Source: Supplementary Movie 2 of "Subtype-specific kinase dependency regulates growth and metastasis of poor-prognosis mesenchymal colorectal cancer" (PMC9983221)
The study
The authors ask which kinases the different molecular subtypes of human colorectal cancer rely on. They remove kinases from cultured cancer cell lines and test what changes. One of the kinases they study is PAK2, which acts downstream of the Rho GTPases RAC and CDC42.

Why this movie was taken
It compares living HuTu-80 cells, a line the authors class as the mesenchymal subtype CMS4. Left panel: wild type (WT). Right panel: PAK2 knock-out (KO) made by CRISPR-Cas9. Lifeact-GFP (green) marks filamentous actin; paxillin-mCherry (magenta) marks focal adhesions; overlap looks white. TIRF microscopy (60x oil objective) shows only the part of the cell close to the glass. Each panel is a selected region cropped from a larger recording (Supplementary Movie 1). One frame every 30 s; the printed clock is in minutes:seconds, from 00:00 to 62:00. No scale bar is visible in the frames supplied.

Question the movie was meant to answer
Do the arrangement and behaviour over time of actin and focal adhesions differ between cells with and without PAK2, and if so, how?

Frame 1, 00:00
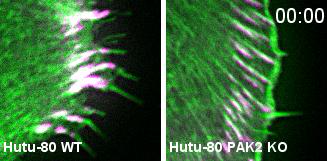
A migrating cell grips its substrate through focal adhesions, where integrins bind the matrix outside and paxillin and other adaptors link them to actin inside. Actin polymerisation pushes the membrane outward, myosin II pulls on the bundles anchored at adhesions, and the balance decides whether an adhesion grows, slides or disassembles. In other cells, PAK2 acts below RAC and CDC42 on LIMK-cofilin, myosin light chain kinase and paxillin (PMC11676821), and tagged PAK2 concentrates in focal adhesions (PMC6868145), so it is placed to tune this balance. Removing PAK2 tests how far HuTu-80 cells depend on it for edge movement and adhesion renewal.

At the start, the two edges are already organised differently. The wild-type cell concentrates paxillin in thick, clustered adhesions heavily overlapped by actin, and thin actin spikes reach past them from an indented margin. These could be filopodia exploring forward or retraction fibres left by a withdrawing edge; only movement will tell. The PAK2 knock-out cell holds slender, roughly parallel adhesions at the ends of fine actin bundles, behind a nearly continuous actin-rich rim with few spikes. That rim suggests a lamellipodium-like edge, though whether it is protruding is not yet known. One region per genotype cannot separate a PAK2 effect from cell-to-cell variation, and turnover cannot be judged from one frame.

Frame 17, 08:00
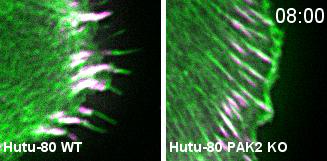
Over these eight minutes both cells keep most of their adhesions while actin at the edge remodels much faster, so the turnover difference expected from PAK2 loss is not yet apparent.

In the wild-type cell, individual spikes lengthen and shorten over a minute or two above thick, persistent adhesions. Regrowth argues that at least some are active filopodia, not just retraction fibres. Lower down, paxillin builds up at the root of one spike, probably as integrins engage there and recruit adaptors. This gives the cell a new grip without the margin clearly advancing.

In the PAK2 knock-out cell, the rim repeatedly thickens, thins and throws out short-lived spikes, so it is ruffling or cycling locally rather than steadily protruding. By 01:30 the margin below the outermost adhesion has drawn inward, leaving a corner that persists, as if that adhesion pins the edge against membrane tension or actomyosin pull. Edge actin therefore remains dynamic without PAK2, perhaps driven by RAC through WAVE-Arp2/3.

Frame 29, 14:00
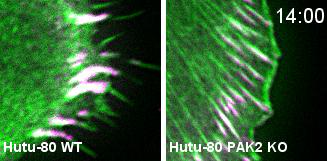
Neighbouring wild-type adhesions now take different courses, so adhesion fate is being set locally even though the margin hardly moves. The two central adhesions thicken and extend outward, their paxillin-rich outer ends reaching the roots of spikes, while the smaller pair just above shrinks and fades. Probably the growing pair recruits integrins and adaptors under sustained actomyosin pull, while the fading pair has lost load or is being disassembled. Spikes change length within a minute or two, yet one stays rooted at the lower central adhesion almost throughout, so a spike's base can outlast its tip's cycles. From 13:00 an isolated actin segment lies well ahead of the margin and carries a faint paxillin spot. It is probably an early integrin contact on a filopodium whose shaft behind has left the TIRF field.

The PAK2 knock-out cell extends spikes from its rim at 10:00 to 11:30, one of them long, and another from the pinned corner at 12:30; all are brief, so making such spikes does not require PAK2. Its rim then becomes thinner and smoother, yet the adhesions behind it and the pinned corner largely hold their places. That fits slow adhesion turnover, but six minutes in one region cannot establish it.

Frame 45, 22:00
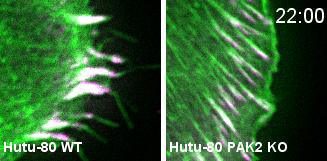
The wild-type cell now builds a new grip ahead of its margin. The faint paxillin spot on the isolated spike segment slides inward until about 17:00, then brightens more than twofold within a minute and holds almost still until about 20:00. Probably rearward actin flow or myosin pull first dragged a weak integrin cluster, and the cluster stalled as it engaged the substrate and recruited adaptors. It then creeps inward again as a paxillin- and actin-rich strand, growing partly from the paxillin patch at the old spike root, ties it to the cell by 22:00. The thick central pair persists, while the actin web below it recedes by 16:00, briefly reforms at 18:00 to 19:00 and recedes again, so the margin between grips cycles rather than simply withdrawing.

The PAK2 knock-out cell still flickers at its rim, with brief spikes. The pinned corner holds and its adhesion looks more robust, while the inner cluster resolves into fewer, longer adhesions aligned with actin bundles. That suggests maturation under tension without PAK2, so its adhesions are remodelling, not frozen.

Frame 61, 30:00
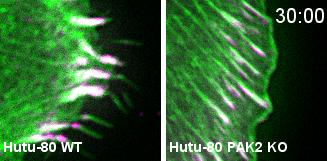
The wild-type cell consolidates the grip it made ahead of its margin. By 24:30 the compact paxillin spot has broadened into an elongated adhesion, and the strand linking it to the cell thickens and persists. Probably force transmitted through this actin link reinforces integrin attachment, so a filopodial contact matures within minutes. It moves only slightly inward, and the older central pair draws its outer ends back a little, so the grip advances the cell's anchorage but not its edge. One spike below that pair, present at 22:00, lasts until about 29:00 before shortening, so some spikes are far steadier than their neighbours.

The PAK2 knock-out cell has a burst of edge activity: spikes and a thick actin bundle peak near 26:00, then the rim is smooth again by 30:00. Behind it, the corner adhesion holds, while the outer end of a long inner adhesion retreats steadily inward as it shortens. That could be sliding under myosin pull or disassembly at its outer end; either way, adhesions still remodel without PAK2.

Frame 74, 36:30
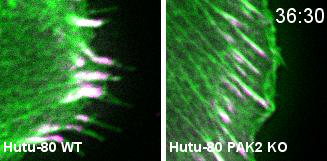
The wild-type cell keeps its established grips while trying new ones on its spikes. The adhesion built ahead of the margin slips slightly inward and thins, yet its actin strand still holds it, so reinforcement under load has plateaued. Behind it, a smaller adhesion contracts into a compact spot. Along the lower margin, paxillin builds up near the root of a persistent spike, so integrin contacts are probably being reinforced there too. Elsewhere spikes come and go, with a bright one extending from the uppermost adhesion at 33:00 and lost by 34:30.

The PAK2 knock-out cell's rim reactivates: it thickens from 32:00, sends out brief spikes between 32:30 and 35:30, and partly fills the hollow above the pinned corner, while the edge below the corner stays concave. This is modest local protrusion, probably actin polymerisation pushing between anchors. Behind it, the corner adhesion extends its inner end after 32:00, apparently joining an in-line segment, while its outer end stays put; it probably grows along its actin bundle. The long inner adhesion has stopped retreating; its outer end is fixed while it becomes shorter and stubbier, and a neighbour fades. Adhesions therefore still change individually without PAK2.

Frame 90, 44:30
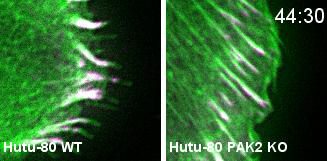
The wild-type cell prunes and reshapes its grips, so a contact made on a spike need not mature. Paxillin at the root of the lower spike stays strong to about 40:30, then falls by more than half while its actin bundle remains. The upper central adhesion shortens from its inner end while its lower neighbour persists. The grip built ahead of the margin narrows, yet its actin link becomes a smooth, curved cable, probably under tension. A small paxillin spot lies on a spike beyond the central pair, perhaps another attempt.

The PAK2 knock-out cell protrudes in brief, local bouts and makes new contacts behind them. Below the pinned corner a lobe forms by 39:00–40:30, withdraws by 42:00–43:00 and reappears at 44:30, while the upper rim ends bulging outward. A thin paxillin strip gathers just below the corner from about 42:30, and further down a slender adhesion lengthens from about 39:30 and persists, while a small patch beside it brightens at 41:30–43:30 and fades. Immature contacts can therefore either grow or be lost without PAK2. The stubby inner adhesion lengthens inward again with its outer end fixed, perhaps growing along its actin bundle. Its anchors mostly hold as the edge cycles between them.

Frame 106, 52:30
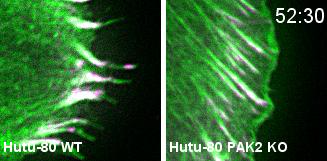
The wild-type cell again builds a grip ahead of its margin. Around the earlier spike-borne grip, isolated actin segments appear at 48:30 to 50:00. A faint paxillin spot is on one by 50:30, and by 52:30 it is compact and bright and joined to that grip by a thin strand. As in the earlier spike-borne grip, paxillin appears first on a detached-looking spike segment and the link to the cell becomes visible later; this one, however, brightens without first sliding inward. Probably integrins engage on the spike and the actin link strengthens afterwards. The paxillin spot seen beyond the central pair at 44:30 did not persist separately, although the upper adhesion there extends outward again.

The PAK2 knock-out cell makes its contacts under the sheet instead. The lobe below the pinned corner fills out by 48:30, and the paxillin strip already lying beneath it condenses into a brighter patch at 48:00–50:30; the lobe then draws back only partly as the patch dims, so this contact probably steadied it only briefly. The corner adhesion holds, its parallel neighbour gains paxillin, and the stubby inner adhesion thins and fades. New adhesions can therefore still strengthen without PAK2, but where they form differs between these two regions.

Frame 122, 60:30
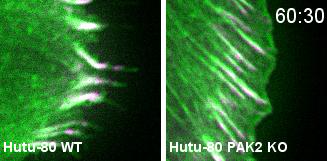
The wild-type cell's newest spike-borne contact slides before it settles. Its paxillin spot drifts steadily inward toward the older grip between 54:30 and 60:00, while the spike's actin shoots well beyond it by 56:30, then shortens by 58:00. Probably actin polymerises at the filopodial tip while rearward flow or myosin pull drags a weakly anchored integrin cluster back. The spot dims after 58:30, but other adhesions in this cell dim at the same time, so some of the loss may be focus; the drift is not. Paxillin also brightens to 58:30 at the older grip's outer end, which stays nearly fixed.

The PAK2 knock-out cell loses one young contact and matures another. The patch beneath the corner's lobe fades by about 56:00, and a small new contact appears near the corner by 58:00. Lower down, a compact paxillin spot from about 54:00 lengthens inward into a slender adhesion parallel to its older neighbour by 60:30, probably growing along an actin bundle under pull. Meanwhile the edge completes another cycle: actin gathers into a straight, thick bundle below the corner at 55:00, with a brief spike; the rim then thins and the lobe draws back, leaving a hollow by 60:30. The corner adhesion and its neighbour hold. Adhesion assembly, elongation and loss can all proceed without PAK2.

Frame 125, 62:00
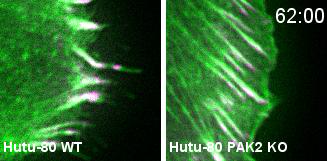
The PAK2 knock-out cell refills the hollow below its pinned corner within 90 seconds. Spikes reach out beneath the corner at 61:00, a ruffling sheet follows, and by 62:00 an actin-rich edge runs almost straight from the corner to the adhesions below. Actin polymerisation probably pushes the membrane out between anchors, since the corner adhesion, its neighbours and the newly lengthened adhesion below stay put.

The wild-type cell's spike-borne contact has stopped drifting, and its paxillin is compact and bright again while the spike's tip extends slightly. Its older adhesions do not brighten to match, so this is probably renewed paxillin recruitment, perhaps helped by sharper focus: the contact may be holding. The spike below it shortens, while the thick adhesions persist.

Over the hour, the wild-type cell repeatedly placed contacts on spikes ahead of a nearly stationary margin; the knock-out cell cycled a sheet-like rim between slender, aligned adhesions and grew new ones behind it. Both remodelled adhesions, so these two regions suggest different organisation but cannot establish different turnover rates or attribute the contrast to PAK2.

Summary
Migrating cells grip the substrate through integrin-based focal adhesions coupled to actin; polymerisation extends the edge while myosin pull probably loads the grips. Over 62 minutes both cells kept long-lived adhesions while edge actin remodelled faster.

The wild-type cell held thick, clustered adhesions behind an indented, nearly stationary margin, and spikes grew and shortened beyond it. Faint paxillin appeared on one spike by 13:00, slid inward, stalled as it brightened at 17:00–18:00, and matured into an elongated, actin-linked adhesion by 24:30. Another contact brightened ahead of it by 52:30, drifted inward from 54:30 to 60:00, then held to 62:00. Paxillin at the root of a lower spike faded after 40:30, so not every such contact matured.

The PAK2 knock-out cell kept slender, parallel adhesions on actin bundles behind a sheet-like rim. The rim ruffled and made brief spikes. Around a pinned corner, the edge protruded and withdrew (39:00–44:30), filled out by 48:30, hollowed by 60:30 and refilled by 62:00. Inner adhesions shortened, lengthened or faded; a patch beneath the corner came and went, and a new adhesion grew from a spot at 54:00 into a long, aligned one by 62:00.

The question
The movie answers partly. Organisation clearly differs between these two regions: 00:00, 14:00, 36:30 and 62:00 show clustered grips and spikes in wild type, against aligned slender adhesions behind a continuous rim in the knock-out. The full recording of the same cells shows that these edges are typical of each cell: a compact, spiky wild-type cell and a larger, rounded knock-out cell with a rim around it. Behaviour differs too: wild type built contacts ahead of its margin (13:00–24:30, 50:30–62:00), whereas the knock-out cycled its rim between anchors (39:00–62:00) and built contacts behind it. Yet both made spikes, kept some adhesions and remodelled others. Slower turnover without PAK2 is not shown: in that full recording, corrected for drift, about 60% of adhesion area was still occupied 20 minutes later in the wild type and about 50% in the knock-out, and slender adhesions lose overlap with small shifts. One cell per genotype cannot attribute the contrast to PAK2; that needs many cells, measured adhesion lifetimes and PAK2 re-expression.

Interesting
1. Wild-type spike contacts formed twice at nearly the same site, each later joined to older grips. The first matured although no broad sheet visibly overran it; in spreading fibroblasts, filopodial shaft adhesions matured only beside a cycling lamellipodium (PMC4167701). An existing adhesion may favour new filopodial attachment. The sequence is clear, the cause uncertain. Test by imaging active integrin and MYO10 at spike tips, then depleting MYO10 or talin.

2. The knock-out's corner adhesion kept its outer end near the edge while the rim cycled around it, and became about one and a half times longer between 14:00 and 52:30. The growth was inward, mostly after 32:00, and partly by joining an in-line segment. It may anchor the membrane and grow along its actin bundle under tension. Pinning is moderately certain, tension a guess. Sever the bundle by laser, or inhibit myosin II, and watch the corner.

3. The knock-out's young contacts met opposite fates minutes apart: the patch beneath the corner faded by about 56:00, while the spot lower down lengthened into an adhesion by 62:00. Capture by an actin bundle may decide which survives. The fates are clear, the cause a guess. Image myosin II with paxillin, and test whether releasing tension stops the elongation; compare with wild-type spike contacts.

